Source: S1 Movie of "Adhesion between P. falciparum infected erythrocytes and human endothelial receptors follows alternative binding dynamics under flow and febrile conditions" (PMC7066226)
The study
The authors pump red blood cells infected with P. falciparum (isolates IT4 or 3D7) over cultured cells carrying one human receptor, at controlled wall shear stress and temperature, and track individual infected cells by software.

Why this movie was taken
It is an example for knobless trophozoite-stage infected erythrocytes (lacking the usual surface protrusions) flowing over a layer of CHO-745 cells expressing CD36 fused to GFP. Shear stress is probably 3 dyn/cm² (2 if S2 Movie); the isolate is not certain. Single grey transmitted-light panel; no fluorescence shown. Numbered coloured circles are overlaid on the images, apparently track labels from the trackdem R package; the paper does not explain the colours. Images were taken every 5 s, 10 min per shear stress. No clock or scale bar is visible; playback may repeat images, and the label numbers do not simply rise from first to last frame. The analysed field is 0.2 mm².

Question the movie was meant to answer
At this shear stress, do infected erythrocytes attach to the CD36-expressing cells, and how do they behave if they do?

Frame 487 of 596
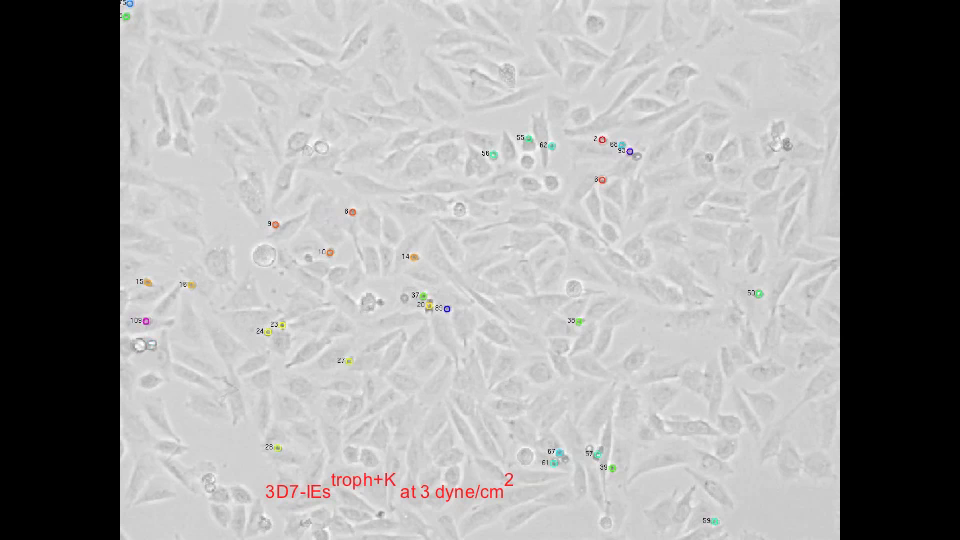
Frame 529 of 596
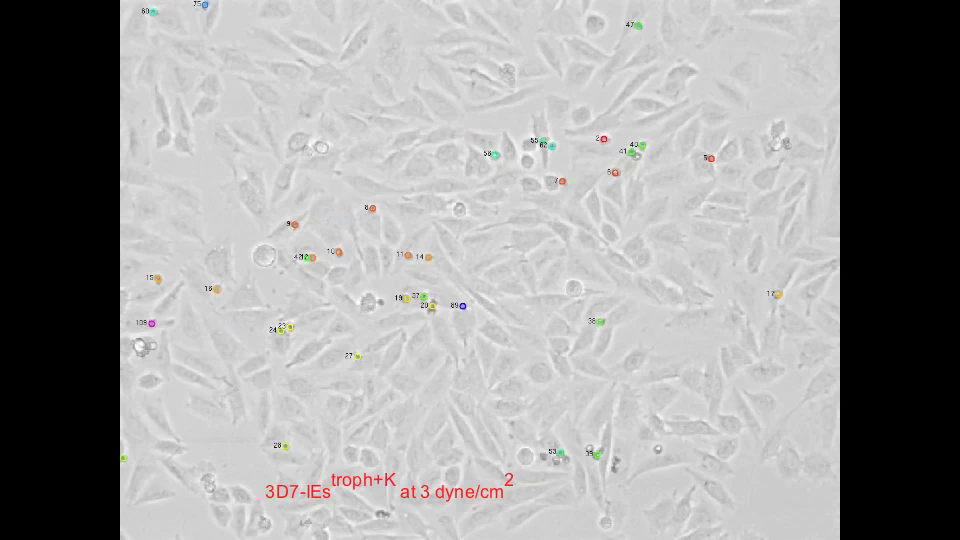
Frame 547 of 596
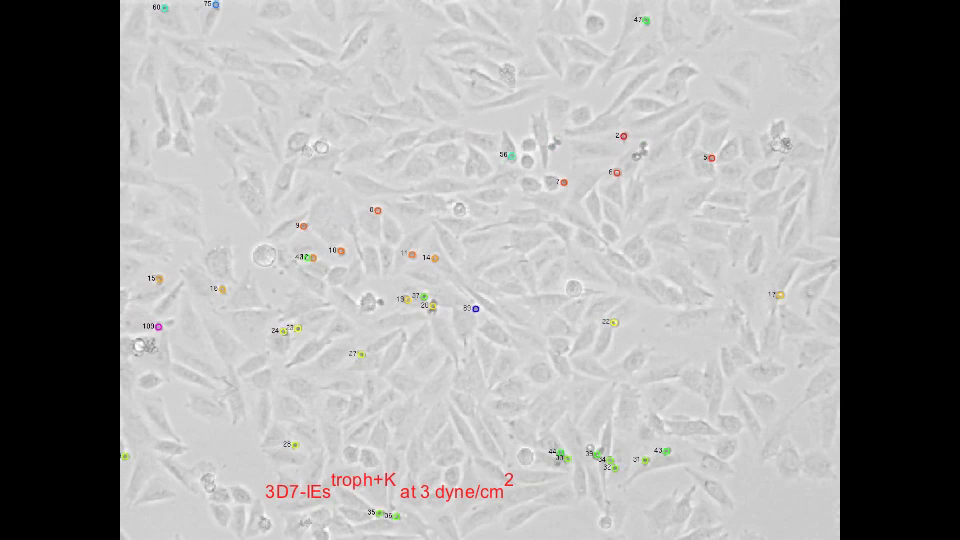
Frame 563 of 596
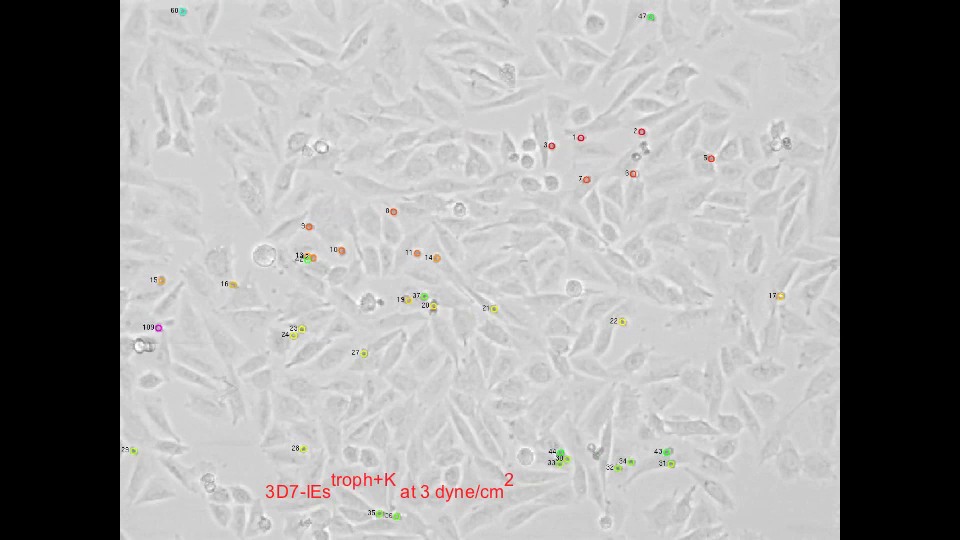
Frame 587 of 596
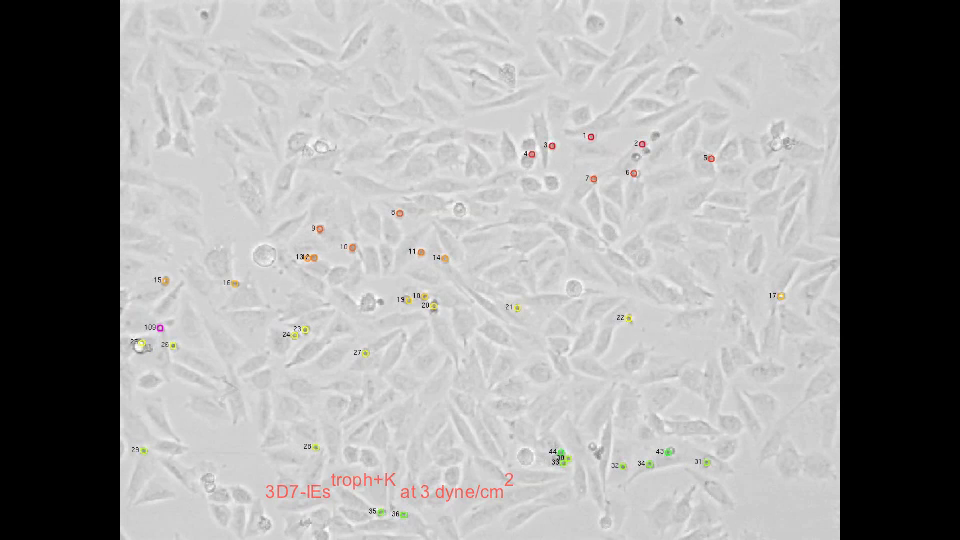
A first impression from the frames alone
Long-bound cells speed up together late in the movie. The notes treat each cell's pace as its own, but several unrelated cells look faster after about frame 490-510. Approximate positions read from the contact sheets (scale from the 0.2 mm² field): cell 15 moves about 12 µm in frames 289-487, then about 15 µm in the shorter 487-595. Cell 10 moves about 5 µm in frames 385-510, then about 16 µm in 510-595. Cell 109 moves about 13 µm, then about 11 µm in roughly half the time. Cell 8 moves about 10 µm in 221-487, then over 40 µm. Cell 28 also speeds up after about frame 527. Cell 23 slows and some cells stay still, so the change is not universal. Inferred causes: slow upward drift in shear, cooling or warming, bond wear or PfEMP1 loss on long-rolling cells, or loss of accessible CD36 from used surface. Part of it could be regression to the mean, because some of these cells had been stalled.

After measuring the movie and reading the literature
Late speed-up is chance picking from stop-and-go rolling
A few infected red cells do creep faster late in the movie, but of 16 marked cells that could be compared 9 sped up and 7 slowed, so no shared late change is detected.

Infected red cells rolling on CD36-bearing cells can look as if they loosen together near the end of this movie. Two tests that the proposed causes need cannot be run: there is no pump or temperature log, and no view of PfEMP1 or CD36. The count that can be made goes against a shared change: of 16 ring-marked cells measurable on both sides of frame 490, 9 are faster and 7 slower (mean 0.51 to 0.57 µm per image, p=0.71).

The recording is sound for this. Each source image lasts three movie frames throughout and the background does not shift. The caption identifies knobby 3D7 trophozoites at 3 dyn/cm². There are about 198 images, too many for 10 min at 5 s, so I report speed per image.

The first reader saw real motion. Cells 8, 15, 16 and 109 are faster after frame 490; cell 10 is not (0.44 to 0.47), because it ran, stalled and ran again. Slope breaks of these five fall at frames 244, 475, 502, 517 and 544.

The test detects a 1.5-fold rise when I insert one (12 of 16, p=0.02). With unmarked and stalled bodies included, 16 of 30 are faster and 9 slower at frame 481 (p=0.21), with similar results at 505 and 529.

Selection explains the pattern. Cells slow before a cut go faster afterwards in 25 of 32 cell-cut pairs at earlier cuts, and in 6 of 7 at frame 493; fast cells tend to slow (33 of 48 and 3 of 4). Staircase motion, with pauses timed differently in each cell, gives this at almost any cut. I put this explanation at about 85%.

Some results lean the other way. Six cells sped up at least 1.5-fold where three are expected (P=0.10), short windows near frame 457 give p=0.05 to 0.09 uncorrected, and pooled speed rises modestly with movie time. A late-cut scan against its own null gives P=0.40, and body speeds had already risen by about frame 199. Seventeen left-edge entries are not faster later (p=0.69). A drift below 1.5-fold remains possible.

Of two other CD36 movies measured, neither shows a late within-cell rise (3 of 6 and 4 of 17 faster). The source paper reports one average velocity per cell. The nearest paper opened, PMC6269544, reports oscillating velocity of adherent trophozoites. What makes cells pause is untested. The finding is ordinary variability and scores low.

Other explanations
Shear or temperature drift (about 8%). The test it needs most, a pump and temperature log, cannot be run. Tests that could: newly started tracks do not get faster (110 starts including fragments, Spearman 0.07, p=0.46; 17 true entries at the left edge, Spearman -0.11, p=0.69), and 9 of 16 cells are faster after frame 490. For it: a pooled rise with movie time (0.20 µm/image per 100 images, CI 0.03-0.38). Against that being a late event: the within-cell slope is 0.01 (CI -0.25 to 0.23), and body speeds had risen by about frame 199. Drift below about 1.5-fold is not excluded.

Bond wear, PfEMP1 loss or CD36 depletion (about 4%). No molecular test can be run on a grey movie. The age term is -0.07 (CI -0.35 to 0.18), and 2 of 2 longest-held cells, 23 and 24, do not speed up. The wide interval leaves a small effect possible.

Weak shared flow pulses (about 3%): synchrony 1.26 against a null 95% range of 0.80-1.25 in 27 tracks. Marginally positive; tracker or compression jitter could give it.

Playback-rate or stage-drift artefact: excluded.

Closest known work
Nearest: PMC6269544 (opened): parasitised erythrocytes tracked on HDMEC at 0.03 Pa; trophozoites flip with oscillating velocity, schizonts roll almost steadily. Same: uneven single-cell motion of adherent trophozoites. Differs: short-time flipping, lower shear, endothelial cells with CD36 and ICAM-1; no long-term acceleration in the passages read. PMC7066226 (opened): rolling on CD36, averages only. PMC3665641 (opened): shear-velocity hysteresis; no spontaneous acceleration in the passages read. PMC3228770 (opened): red cell mechanics, not relevant. PMC8221791 (opened): no match for rolling. Five searches showed no paper reporting late acceleration. Left as new: nothing that the measurements support; only the minute-scale pauses at 3 dyn/cm² in this one movie, an ordinary extension of uneven rolling.

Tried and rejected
Playback-rate change and stage drift. Scanning all cuts: the strongest within-cell change is a slowing near frames 289-313 (8 of 10 and 8 of 9 ring tracks slower, p=0.037 and 0.012, uncorrected, overlapping windows); with unmarked bodies it weakens (11 and 10 of 18 slower, p=0.10 and 0.14), so it is not claimed. Time versus age regression, new-track and synchrony tests. Circular-shift null and injected speed-up. Left-edge entries, slow-before and fast-before selection, late-cut scan null. Limits: ring tracks come from the authors' tracker, which removes static cells; body tracks include debris and clumps; labels were inferred from ring hue and position; with 16 cells a rise under about 1.5-fold could be missed.

